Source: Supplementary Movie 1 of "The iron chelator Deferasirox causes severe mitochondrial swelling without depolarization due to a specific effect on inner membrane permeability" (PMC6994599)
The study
DFX is a drug for iron overload that can be toxic to organs, especially the kidney proximal tubule. The authors use live imaging, mouse kidney and artificial membrane vesicles to test how it affects mitochondria.

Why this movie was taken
It compares mitochondria in living cells with and without the drug. The cells are most likely the opossum kidney (OK) proximal tubule line used for most of the cell work, though the caption does not name them. Left panel: control cells. Right panel: cells already treated with DFX for 40 minutes (concentration not given in the caption; 200 µM is the usual dose in the study). Green is GFP targeted to mitochondria; red is SiR-tubulin, labelling microtubules. Live confocal imaging, 1 frame every 5 s; the printed clock runs from 0 to 4 min 55 s. Scale bar 10 µm.

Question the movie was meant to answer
How do the shape and behaviour of mitochondria, relative to the microtubules, compare between control and DFX-treated cells?

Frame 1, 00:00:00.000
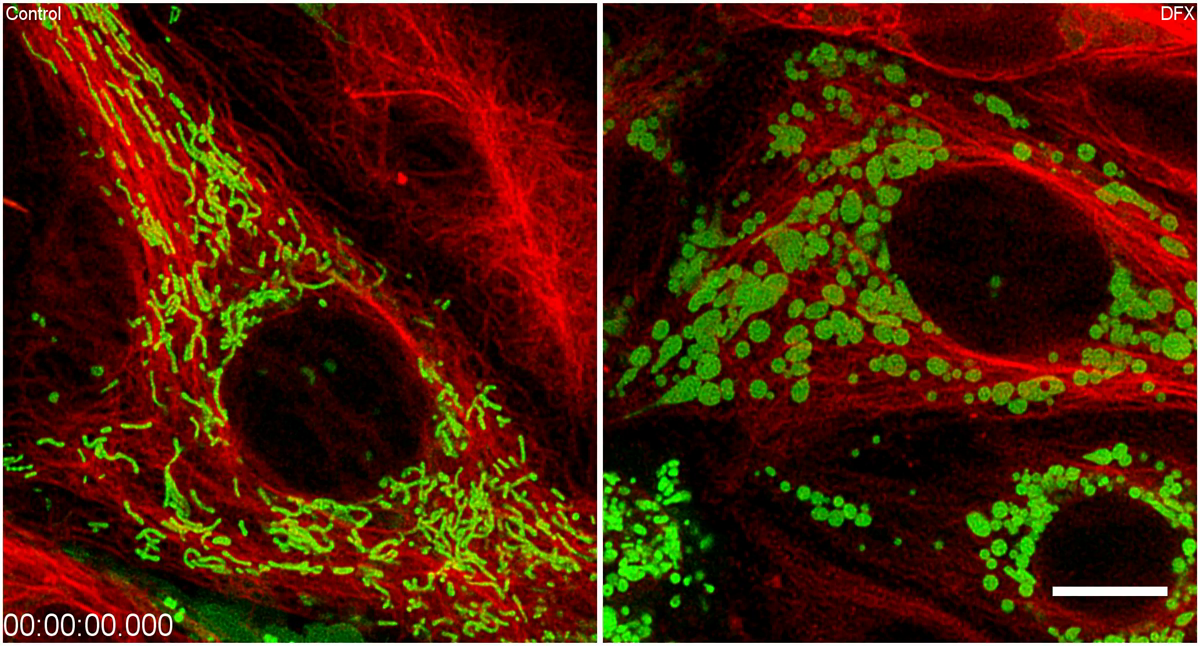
Proximal tubule cells, which these probably are, power solute reabsorption largely by oxidative phosphorylation, so they depend on abundant healthy mitochondria. Mitochondria normally stay tubular through balanced fission and fusion, and kinesin and dynein carry them along microtubules. Their matrix volume depends on ion and water movement across the inner membrane. The comparison asks whether DFX disturbs the organelles themselves, their tracks, or both.

The control cell shows the normal arrangement: thin mitochondrial threads, roughly half a micrometre wide, surround the nucleus and line up with microtubule bundles running into the cell extension. After 40 minutes in DFX, mitochondria in the main cell are mostly spheres and ovals, typically 1.1–1.3 µm across, about a quarter of them 1.5 µm or more, with some larger irregular bodies that could be fused or tightly packed. Fission alone would leave pieces about as wide as the original threads, so a doubled width points to swelling, probably by water entering the matrix. The mitochondria still hold their GFP, arguing against wholesale rupture; their mottled interiors may reflect displaced cristae, or partly imaging noise. Microtubule bundles persist between them, so the shape change does not require loss of the tracks. Two more brightly labelled neighbours have narrower mitochondria, mostly 0.6–0.8 µm, though one of them also holds clear spheres above 1 µm, so response varies between cells. The transition itself preceded filming; whether these mitochondria still move remains to be seen.

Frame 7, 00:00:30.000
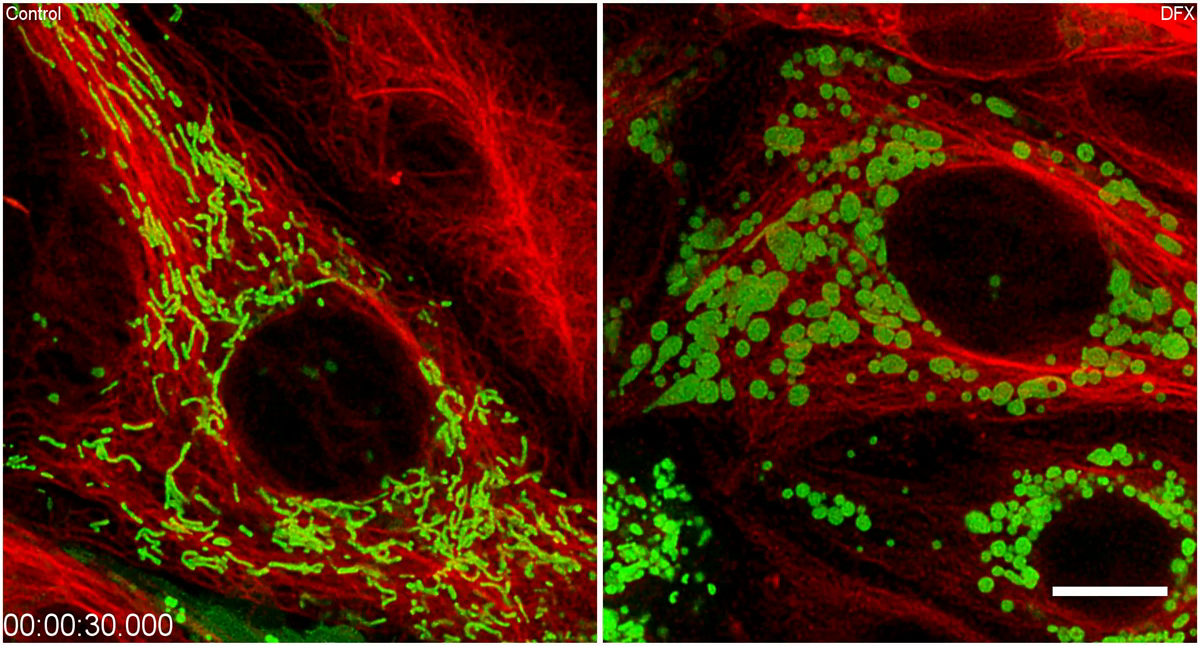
Over these 30 seconds the two states persist, but the mitochondria are not frozen in either. In the control cell, threads bend and slide by a few micrometres at most, still following microtubules. Several along the nuclear edge come to lie nearly end to end, forming an almost continuous line. This could be fusion or simple alignment; without matrix mixing the frames cannot separate them.

The DFX-treated mitochondria keep their swollen outlines and mostly jostle in place, with no obvious long-distance runs. Swelling has therefore probably reached a near-plateau before filming. At the cell margin, one teardrop-shaped mitochondrion draws in its thin tail by 1–2 µm while its body stays put, so its membrane is still deformable. The tail may have been held out by a motor or tether that let go, with membrane tension then pulling it in. Microtubule bundles remain intact, so if transport is impaired, bulk, crowding, or low ATP for motors are likelier causes than lost tracks.

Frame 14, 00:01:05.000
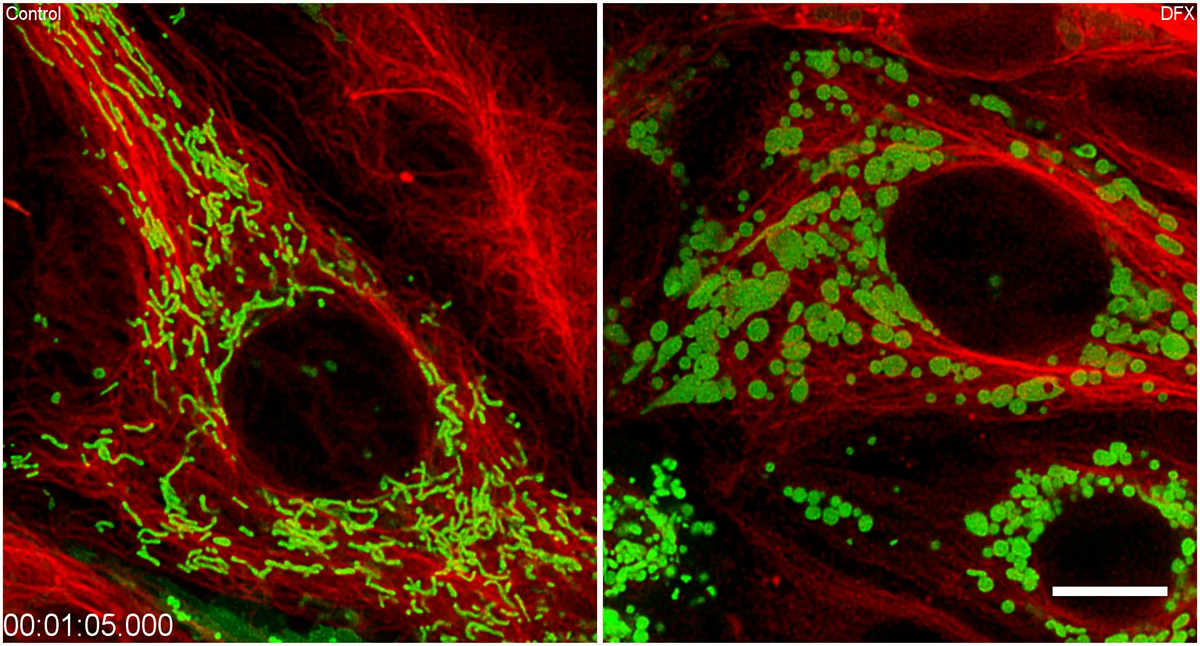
Mitochondria in DFX-treated cells can still separate and travel, although most only jostle. At the edge of the nuclear group in one bright neighbour, a narrow rod about 1.6 µm long, drawn out from packed mitochondria as a thread, comes free between 0:50 and 1:00 and begins to slide away from the nucleus. Fission would produce this, although a rod sliding out from behind its neighbours could look the same. Its width, well under 1 µm, shows that not every treated mitochondrion is equally swollen.

In the other bright neighbour, an elongated mitochondrion at the edge of the cluster comes up against a round one and shortens into a near-sphere by about 0:45. In other cells, mitochondria losing membrane potential shorten into spheroids within minutes without fission (PMC5762872), so rounding by shortening is plausible here, though these labels do not report potential. Mitochondria across that cluster vary in apparent width from frame to frame without reliable enlargement, which does not show continuing swelling.

In the main treated cell, swollen mitochondria keep their positions and most of their outlines, and the teardrop keeps a thin tail, still without long runs.

Control mitochondria stay narrow while shifting and bending. The near-continuous line over the nucleus separates again, favouring transient alignment over lasting fusion, though fission remains possible. Microtubules persist in both.

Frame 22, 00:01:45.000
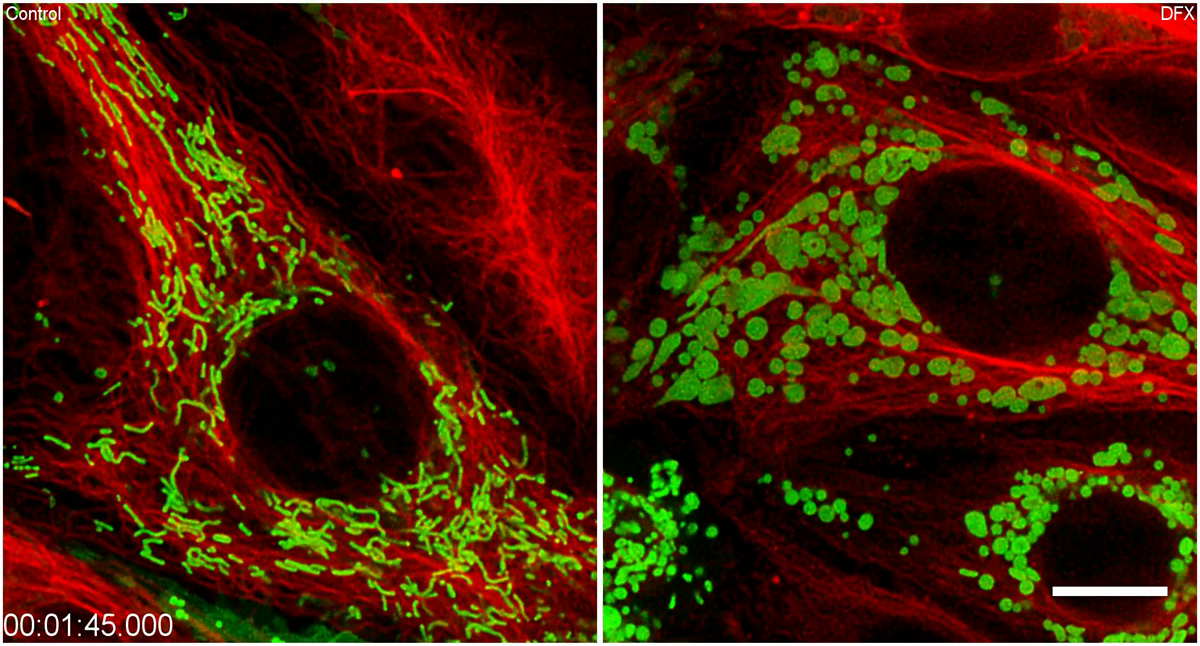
DFX-swollen mitochondria can still be remodelled locally, although most do not travel far. In the main treated cell, a large, irregular mitochondrial body left of the nucleus starts with a blunt edge, then draws out a tapered arm toward the nucleus. The arm appears at 1:25, lengthens fastest, at about 0.3 µm per second, over the next five seconds, and reaches roughly 2.5 µm by 1:45 while the body stays in place. It runs in the direction of nearby microtubules, so a motor is probably pulling a narrow tube from membrane too bulky or too crowded to follow; in other cells kinesin-1 pulls such tubules from mitochondria along microtubules, often where they touch the endoplasmic reticulum (PMC7478960). If so, the tracks and at least some motors still work; a growing microtubule end could also pull. The teardrop at the cell margin slowly draws in its tail by about another micrometre, so extension and recoil coexist.

At the upper cell edge, two swollen mitochondria that had been touching across a visible seam become joined by a bridge at 1:40, leaving a dimple between them. This could be the start of fusion, or one bent mitochondrion whose connection comes into the focal plane. Beside the teardrop, a small two-lobed mitochondrion dims and spreads until it can no longer be told apart from its round neighbour; overlap or fusion would fit.

Control mitochondria stay thin and keep making short shifts.

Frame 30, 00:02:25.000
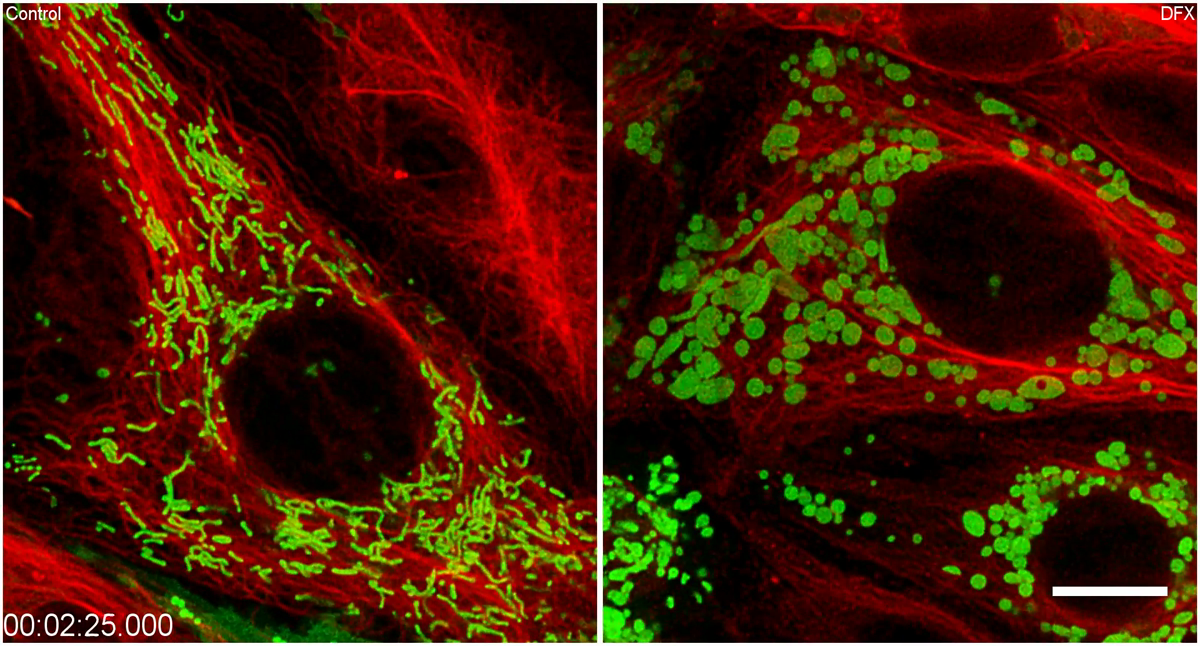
The swollen mitochondria in the main DFX-treated cell first hold and then release their stretched shapes, rather than moving off along the tracks. The arm drawn toward the nucleus stays extended until 2:20, while from about 1:55 the shoulder it springs from grows dimmer than the rest of the body. Between 2:20 and 2:25 the arm collapses into a dim oblong lobe beside a narrower, brighter part of the body. That speed suits a motor or tether letting go, with membrane tension pulling the tube back. The dim lobe could be a piece split off by fission or a part lying above or below the focal plane. At the cell margin, the teardrop draws in the last of its tail between 2:00 and 2:15 and ends blunt, probably through membrane tension and internal pressure once nothing holds the tail out.

At the upper cell edge, the two bridged mitochondria lose the dimple between them and become one bean-shaped body with a single outline and a total area close to that of the pair. Fusion is the simplest reading, although a bent mitochondrion filling in its own notch would look similar and matrix mixing was not tested.

Most other swollen mitochondria keep their size and neighbours. In one bright neighbour, the narrow rod continues to drift outward, reaching about 3 µm from where it separated. Control threads stay thin, bending and shifting along intact microtubules.

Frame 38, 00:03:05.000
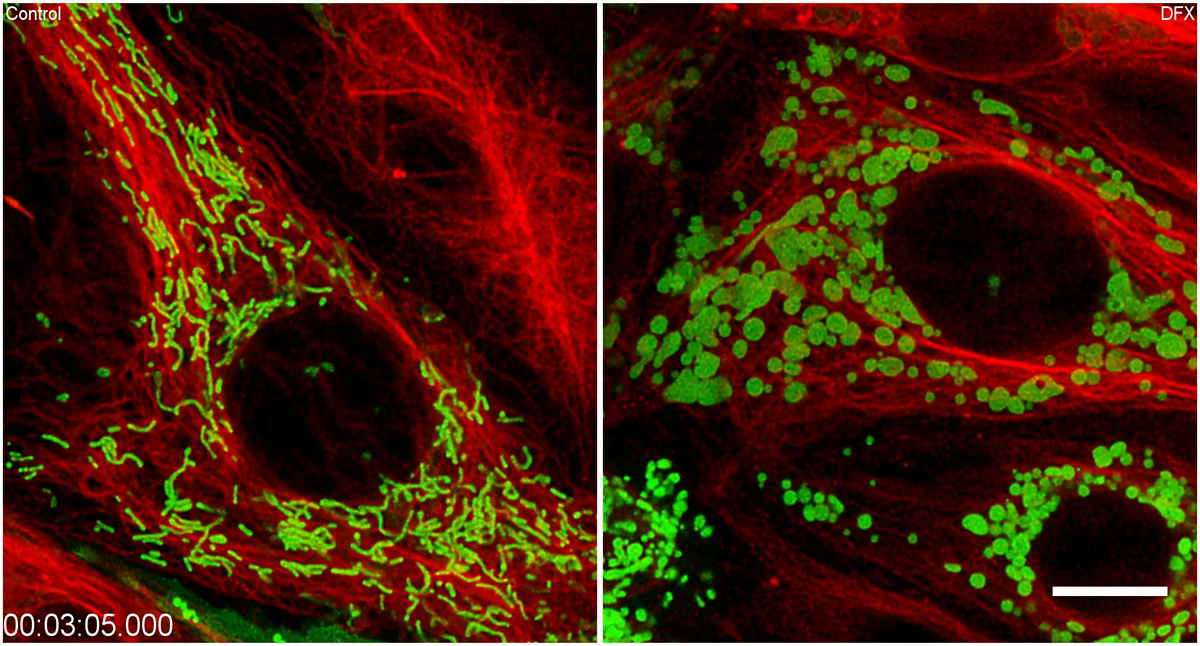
The DFX-swollen mitochondria continue to change shape where they sit, with little sustained transport over these 40 seconds. In the large body left of the nucleus, the dim lobe left by the collapsed arm first narrows, then thickens and regains GFP signal by 3:05 as a broad, arched extension lying along the microtubules. Because it stays continuous with the body, it was more probably a lobe tilting through the focal plane than a stable fission product. A renewed pull by motors, or pressure from a neighbour, could also help shape it. Against the nuclear edge, a wedge-shaped mitochondrion sharpens at its lower end into a point that reaches toward a pair of small spheres, again as if membrane were being drawn along a local structure.

In the sparse cluster in the thin cytoplasm between the treated cells, a sphere about 1.3 µm across flattens into a short oblong between 2:45 and 3:00, so a round, swollen form is not fixed.

In the packed group near the cell's lower edge, mitochondria shift slightly and stay flattened against each other with notches still marking their borders, so contact need not mean fusion. The joined body at the upper edge, by contrast, remains one smooth oval. Most spheres keep their size, supporting a swelling plateau without recovery or rupture. Control threads remain thin and flexible, and microtubules persist in both conditions.

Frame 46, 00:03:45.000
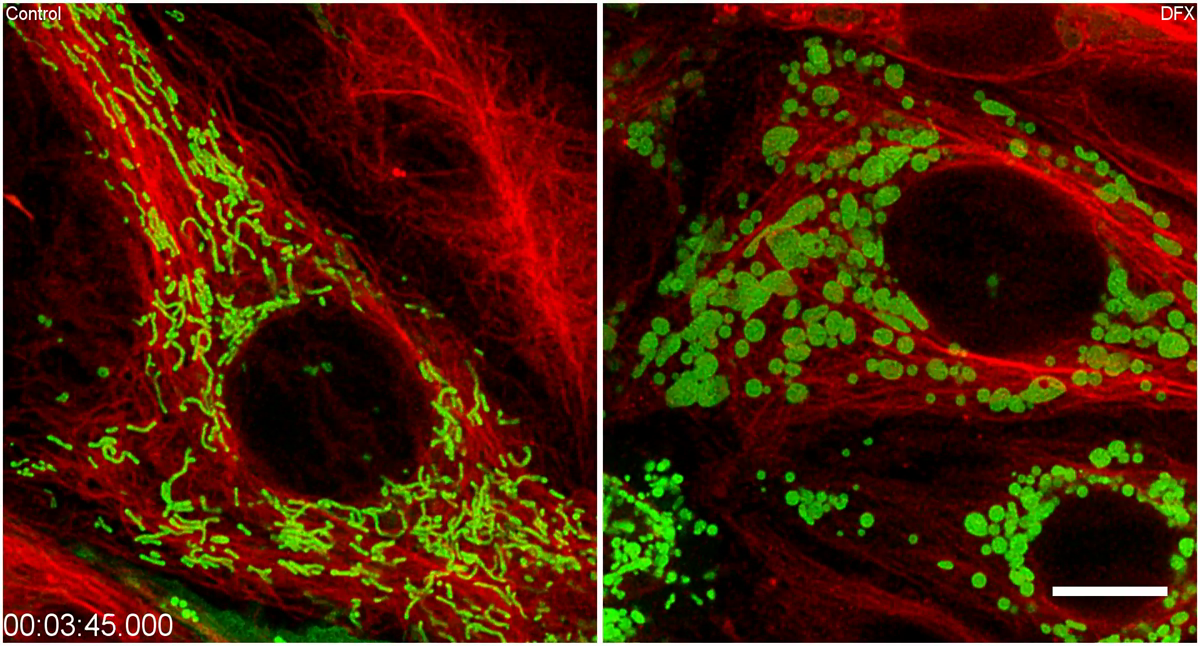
Some small DFX-treated mitochondria still move along microtubules while the bulkier ones only deform. Beside the lower-left nuclear edge, a touching pair of small spheres, contacted by the pointed tip of a wedge-shaped mitochondrion, jumps about 1.5 µm along a microtubule bundle between 3:20 and 3:25, close to 0.3 µm per second, and has moved about 2–3 µm from its starting place by 3:45. The wedge's tip has already drawn back at 3:20. A motor carrying the pair, freed from a contact that had held it, would fit the speed and direction; a push or local flow is less likely because nearby mitochondria stay put. From the wedge's other end, a thin GFP-bearing extension along the nuclear edge is starting at 3:15, reaches a few micrometres at 3:20 and is gone at 3:25. A brief pull on the membrane, by a motor or an endoplasmic reticulum contact, followed by recoil would explain it.

The large body left of the nucleus becomes blockier. Its arched lobe stays joined to it, while a cleft opens between the body and a blunt finger on its opposite side, which could be a neighbour that was only touching.

Most spheres, including those packed at the lower cell edge, keep their size and GFP, so swelling shows no general recovery or rupture. Control mitochondria remain narrow, flexible threads making short shifts, and microtubules persist in both conditions.

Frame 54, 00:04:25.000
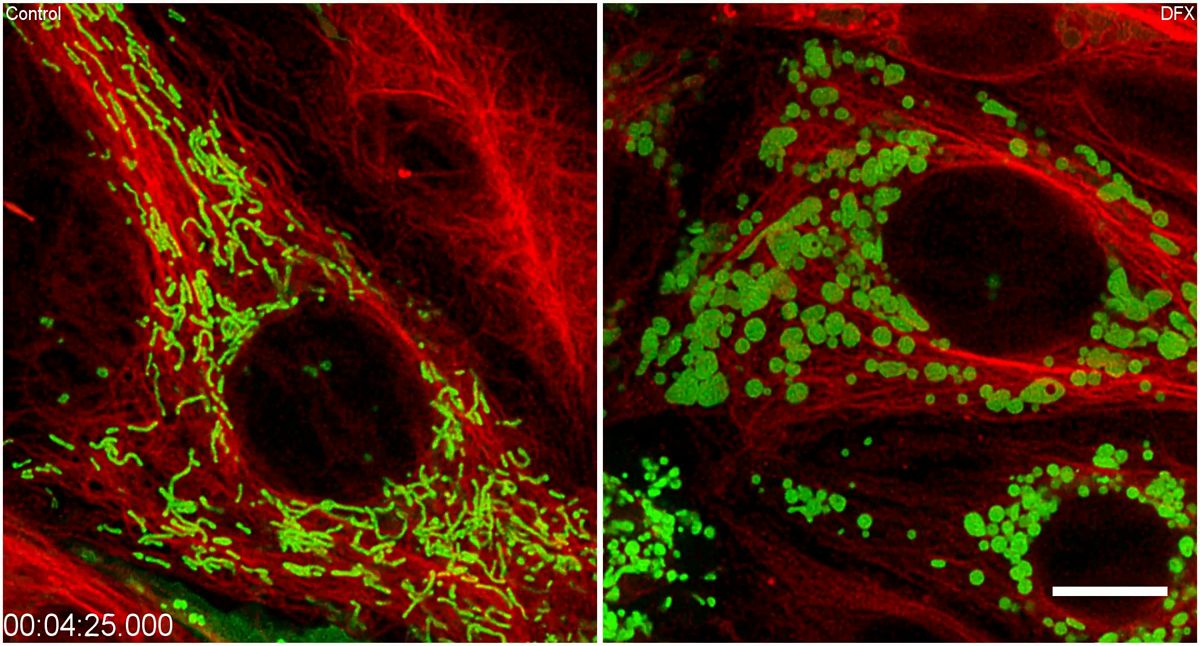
The DFX-swollen mitochondria keep reshaping against one another, mostly within about a micrometre of where they were. In the packed group at the lower cell edge, a dim shoulder disappears at about 4:05, leaving a flattened, roughly triangular mitochondrion pressed against a rounder one. This fits soft, water-filled organelles settling into the space available. Fusion or a lobe moving through focus could also explain the lost shoulder, and the notch that remains argues against complete merging.

In the sparse cluster between the treated cells, a bright mitochondrion that had been short and blunt narrows from about 4:05 and extends a thread roughly half a micrometre wide and 1.5–2 µm long by 4:25. A motor or another membrane contact is probably drawing it out, and it shows that a mitochondrion in DFX can still take a tubular shape.

Below the nucleus, an oval mitochondrion encloses a round GFP-free pocket about 0.9 µm across, which it has carried since filming began. SiR-tubulin signal in the pocket is nearer that of the surrounding cytoplasm than that of the mitochondrial body, which favours a cup or ring around cytoplasm over a vacuole inside the matrix. Mitochondria losing membrane potential in other cells form such cupped spheroids (PMC5762872). A single plane cannot exclude signal from above or below.

Size and GFP otherwise hold steady, supporting the plateau. Control threads remain narrow, bending and regrouping around the nucleus, while microtubules persist in both conditions.

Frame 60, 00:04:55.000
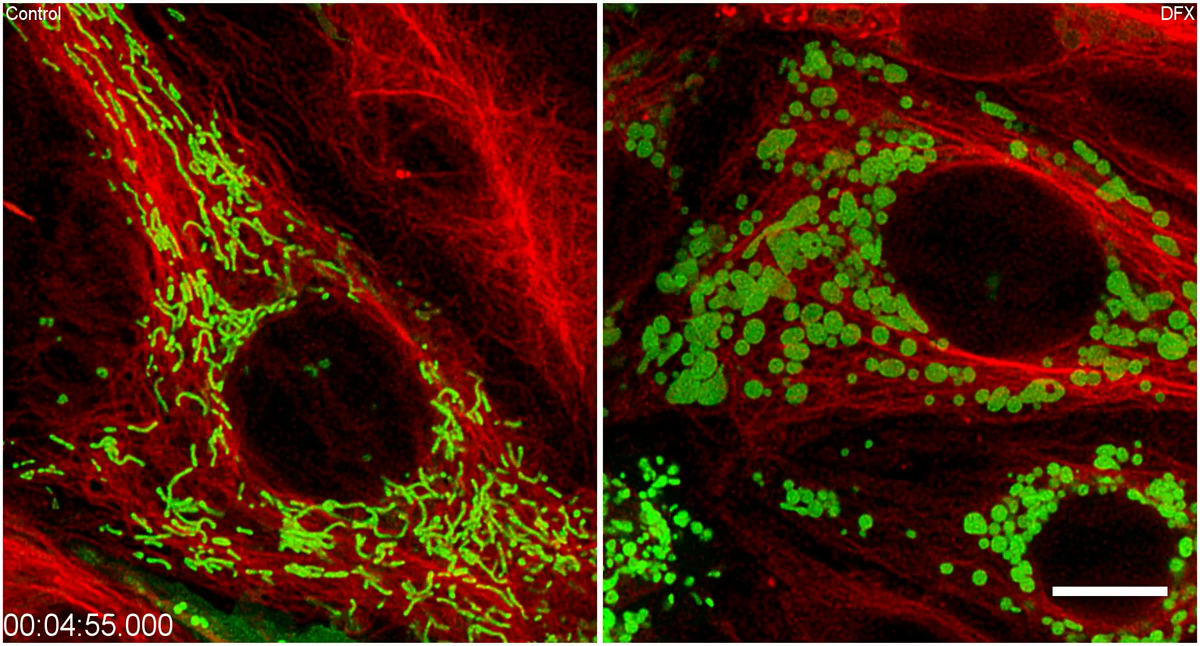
The DFX-treated cells end the recording with most swollen mitochondria held in place among microtubules, while a few still change form. In the packed group at the lower cell edge, the rounder mitochondrion draws out a pointed spike, about a micrometre long, that wraps along the side of the sphere above it from about 4:35. The dark gap around that sphere stays clear, so those two have not merged, but the border with the triangular neighbour is reduced to a notch and a partial merger there cannot be excluded. Motor pulling or squeezing between neighbours could shape the spike.

In the sparse cluster between the treated cells, the thread lengthens to about 2.5 µm. Most spheres elsewhere keep their size and GFP, which fits a matrix volume near its plateau. The pocket in the oval mitochondrion below the nucleus stays GFP-free and unchanged in width, so it is a lasting structure.

The left-hand bright neighbour's mitochondria remain small and irregular, with no lasting enlargement. Control threads still bend and shift without rounding, so five minutes of imaging alone does not produce the swollen form.

DFX therefore appears to act mainly on the mitochondria, probably through inner-membrane permeability and matrix water, rather than by dismantling their tracks, although a taxane-based tubulin probe may itself steady microtubules. These labels do not measure membrane potential or ATP, so lost function remains an inference.

